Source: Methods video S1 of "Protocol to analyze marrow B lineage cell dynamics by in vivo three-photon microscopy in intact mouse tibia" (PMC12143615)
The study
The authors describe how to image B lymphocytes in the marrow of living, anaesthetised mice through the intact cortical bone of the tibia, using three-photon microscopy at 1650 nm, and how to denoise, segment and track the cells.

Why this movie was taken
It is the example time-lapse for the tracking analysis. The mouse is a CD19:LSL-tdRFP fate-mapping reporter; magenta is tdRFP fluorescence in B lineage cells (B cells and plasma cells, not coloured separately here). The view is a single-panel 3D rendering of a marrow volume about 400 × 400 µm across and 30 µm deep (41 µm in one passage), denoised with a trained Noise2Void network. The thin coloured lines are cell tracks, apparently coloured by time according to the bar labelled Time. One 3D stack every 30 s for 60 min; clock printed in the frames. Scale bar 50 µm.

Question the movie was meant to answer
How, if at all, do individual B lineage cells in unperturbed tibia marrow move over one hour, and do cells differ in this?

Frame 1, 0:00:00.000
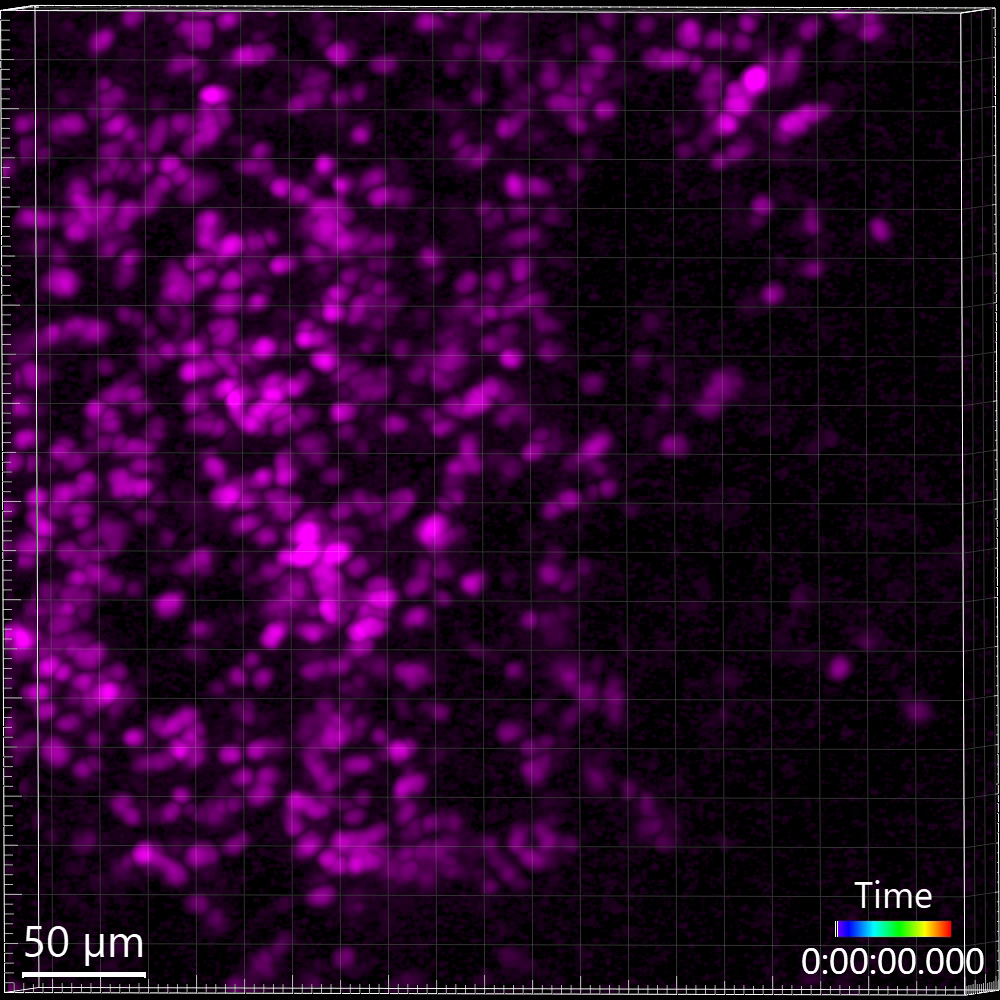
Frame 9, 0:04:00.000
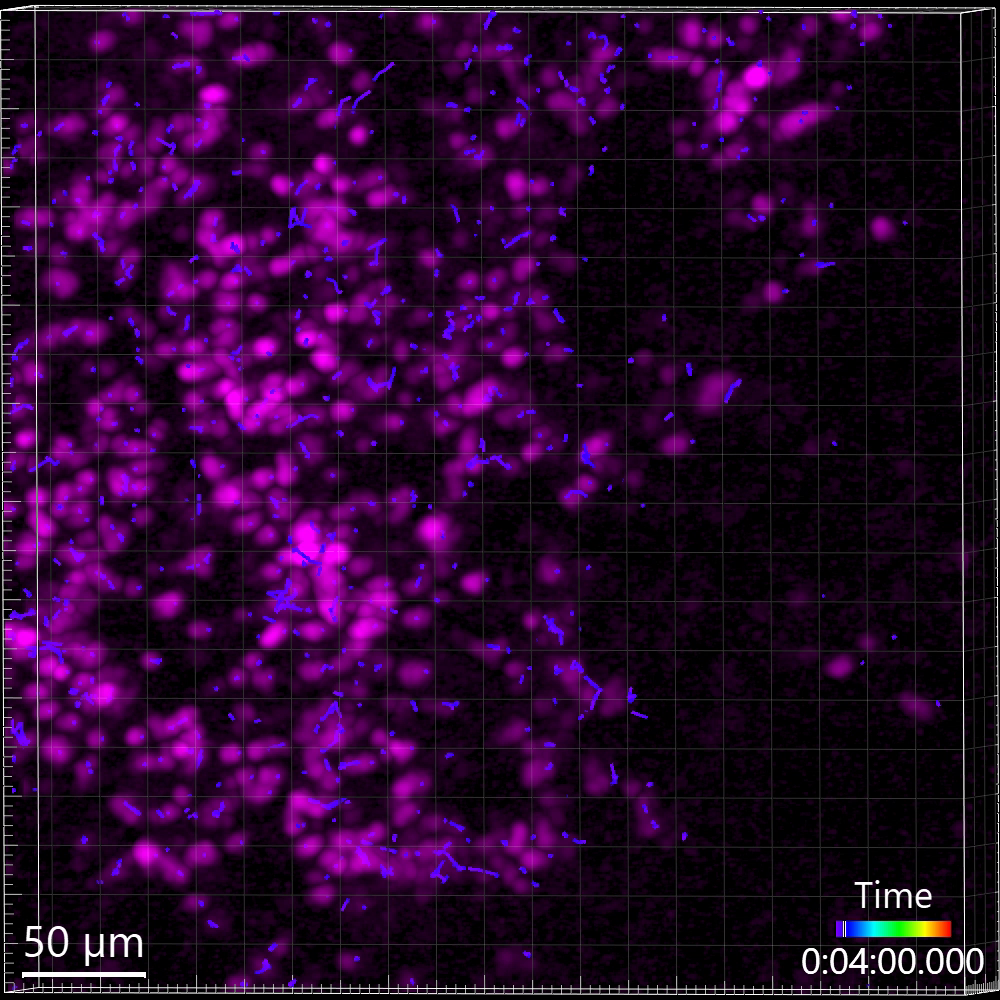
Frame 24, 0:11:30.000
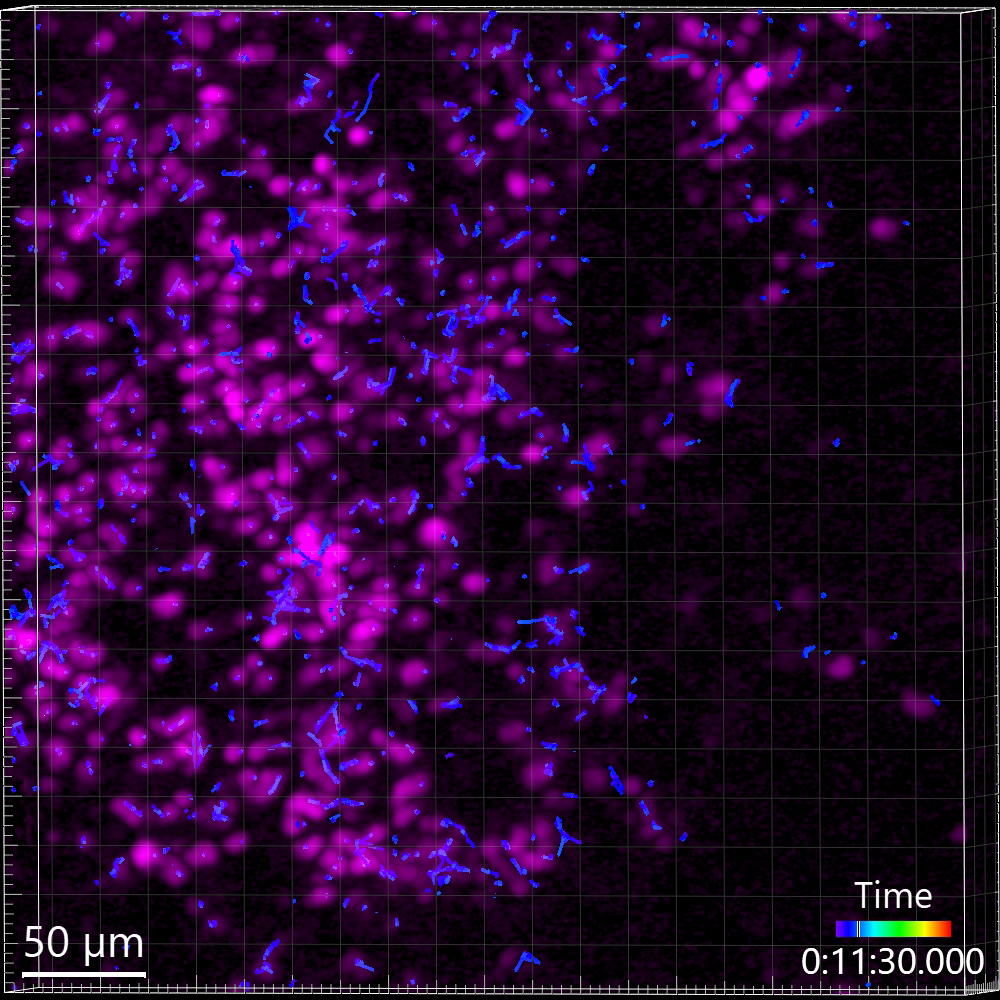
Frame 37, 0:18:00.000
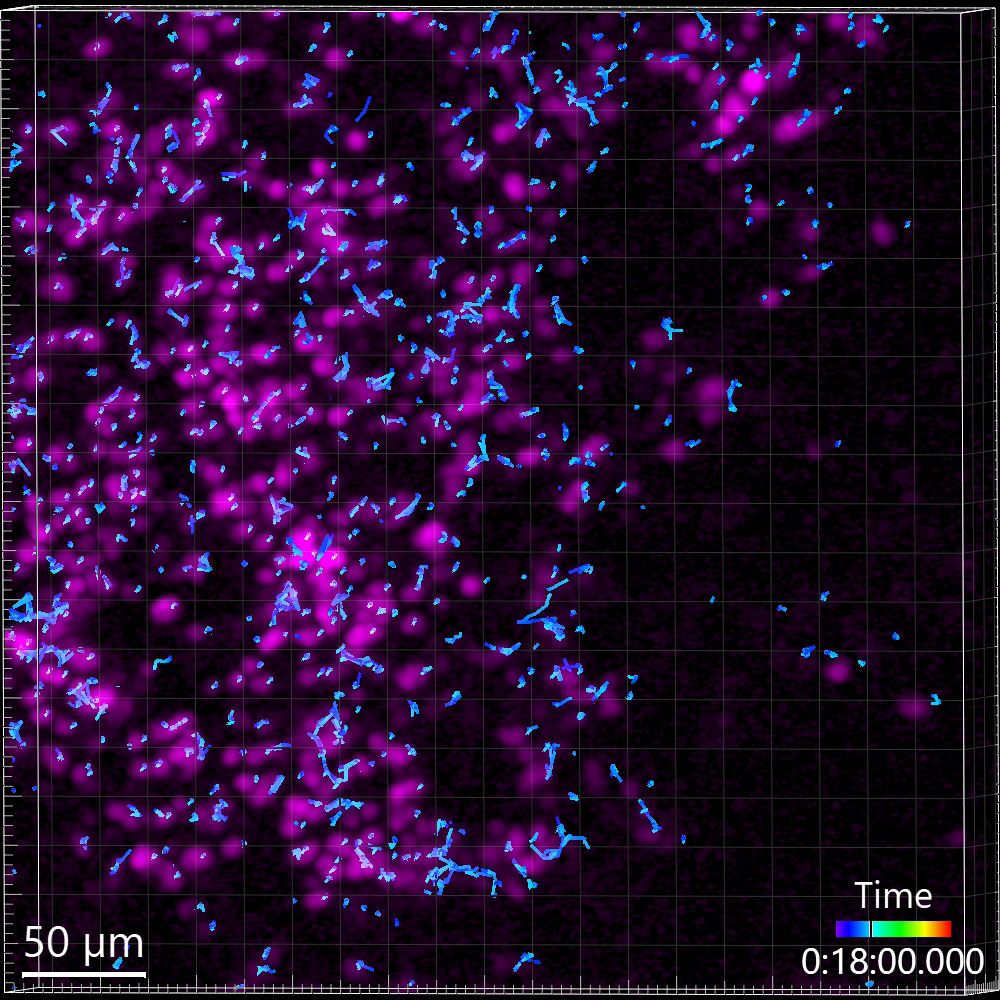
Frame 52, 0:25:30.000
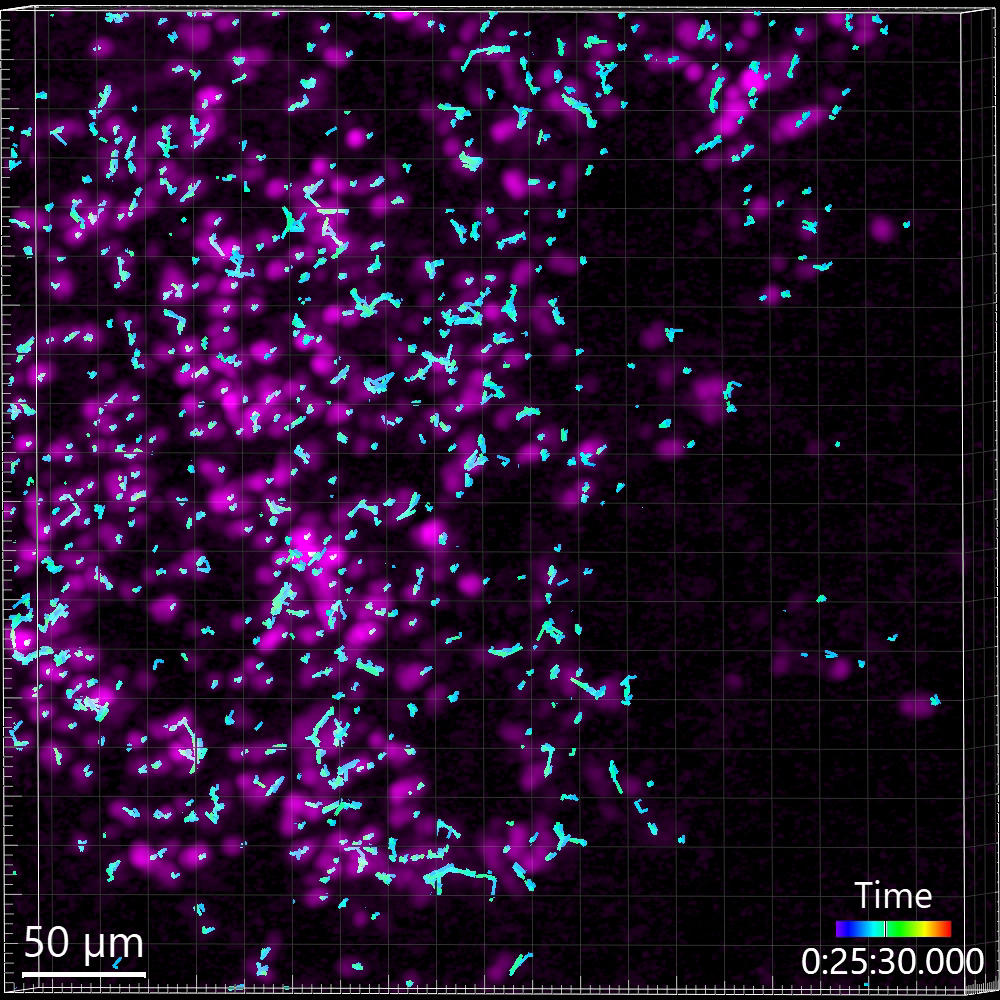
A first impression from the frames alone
Two B lineage cells crawl the same route and disappear 30 s apart. Frames and notes: two tdRFP cells travel about 20 µm along neighbouring paths past fixed cells. They slow, make a short last advance, then each drops from near full brightness to background in one 30 s interval (10:00-10:30 and 10:30-11:00). They were within about 15 µm of each other. Established: B cells leave marrow through sinusoids, aided by sphingosine-1-phosphate and reduced CXCR4/VLA-4 retention. Inference: the shared path and near-simultaneous loss suggest a preferred exit site, or two cells crawling on the inner wall of a vessel and released by one change in flow. A fast drop in depth or contact death would look the same. Two independent losses this close in space and time would be unusual, because most cells stay put.

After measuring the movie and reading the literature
Two fastest marrow cells vanish together
In living mouse bone marrow, the two B lineage cells that travelled furthest in the first ten minutes moved side by side, sped up and then disappeared from view within 30 seconds of each other, but the movie cannot show whether they entered a blood vessel or just left the thin imaged layer.

The two tests that would decide what happened, the depth of each cell before loss and a vessel marker, cannot be run on this flattened rendering. What follows is one event involving two cells in one movie.

Most B lineage cells here hardly move. Of 242 cells linked from frame 1 through frame 21, the median net displacement was 1.2 µm. Cells A and B, in a cell-poor gap near the top edge, moved 26.5 and about 19 µm; the next moved 9.6 µm. Linking lost 150 of 392 starting cells, but none of the 53 tracks of intermediate length exceeded 11.5 µm. A and B ran in parallel, 15-22 µm apart, almost paused, then accelerated from frame 17. A was last seen in frame 21 and B in frame 22, 12.5 µm apart, both bright. Fixed neighbours stayed and the field did not shift.

Is the pairing more than chance? About six of nine abrupt losses in the hour look credible. Placing 6 to 14 losses at random on bright cells gives a pair this close in 0.4-2.1% of trials, a test made after the pair was noticed. Against a shared signal, 4% of other motile pairs have speeds as well matched. B was also dim and broad in frame 21, so the frame 22 cell could be A after a jump; two cells are lost either way.

Four of the six credible losses were unusually mobile beforehand. That fits cells leaving the marrow, and equally fits cells crawling out of a slab of 11 slices and 30 µm. I rate the two about equal. Hiding under a fixed cell is less likely: the cell beside A brightened by 21%, but its earlier trend predicted most of that, and no extra object showed there afterwards. Death would not explain acceleration before loss.

The source paper draws routes in this gap among all tracks in Figure 6B but describes neither the pair nor the loss. Figure 4C, apparently the same field with third-harmonic signal, shows no vessel that I can recognise there. The companion paper states that marrow B cells can cover 40 µm in ten minutes, so the motility is ordinary, and sinusoidal egress is established. Only the closeness of the two losses is new. The raw stack in side view would settle the depth question.

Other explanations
1. Depth exit from the slab by crawling (about 40%). For: 11 slices, 30 µm; B's dimming in frame 21; A's brightness varied between 103 and 179 along its path; 4 of 6 credible losses were mobile cells, as expected if movers cross the slab faces. Against: needs roughly a cell diameter of depth motion in 30 s, about twice the fastest in-plane step, unless near a face already. 
2. Occlusion by fixed cells or identity swap (about 15%). For: A was one step from the fixed cell at (358,134), which ended 21% brighter (98.6th percentile of 220 cells). Against: its own trend over frames 1-17 predicts 228 for frames 24-34 and 236 was seen, so the brightening needs no hidden cell; from frame 23 no extra object stands out beside it; its width hardly changed; nothing re-emerges in sampled frames up to 121. B's candidate cover was unchanged (235 to 236). A lasting, exact overlap is not excluded. 
3. Death or engulfment of both (about 5%). Against: both accelerated, no debris. 
4. Drift, focus or rendering artefact (under 3%). Against: no shift, fixed neighbours stay; whole-field jumps are at frames 36-37 and 83-84, with a smaller one near frames 99-100. 
5. Coincidence of two unrelated departures: 0.4-2.1% for randomly placed losses, higher if losses cluster where motile cells are; compatible with accounts 1 and vessel exit.

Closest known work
Nearest opened: PMC11466647 (companion, passages read): same mouse and method, states that marrow B cells can migrate as far as 40 µm within 10 min, citing Beck et al. 2014 (not opened). The motility of A and B is therefore ordinary; no B cell departures in the passages read. 
PMC2823786 (passages read): immature B cells enter sinusoids, stay briefly, then enter blood, partly through S1P and S1P1; measured by labelling and flow cytometry, no single-cell timing in the passages read. 
PMC12143615 (source, opened): same movie; routes drawn, event not described. 
PMC4537204 and PMC10205706: only titles and abstract openings seen (B cell egress; vessel-entry hotspots of a parasite). 
Left as new: only the close pairing in space and time of two losses, n = 1 pair. Six searches found no match.

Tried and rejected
Drift or focus jump: none at the losses. Occlusion: fits, residual images and trend extrapolation give no support. Synchrony as proof: rejected, 4% of motile pairs match. Taking all detector hits as departures: rejected, about 6 of 9 are credible. My first analytic chance estimate (0.005-0.015) is replaced by a simulation (0.004-0.021). The first strict detector missed A because the fixed neighbour fell in its window. A dim object near (341,115) was there in frame 1 and is not a remnant. Looking for a vessel in Figure 4C: not recognisable, not decisive.

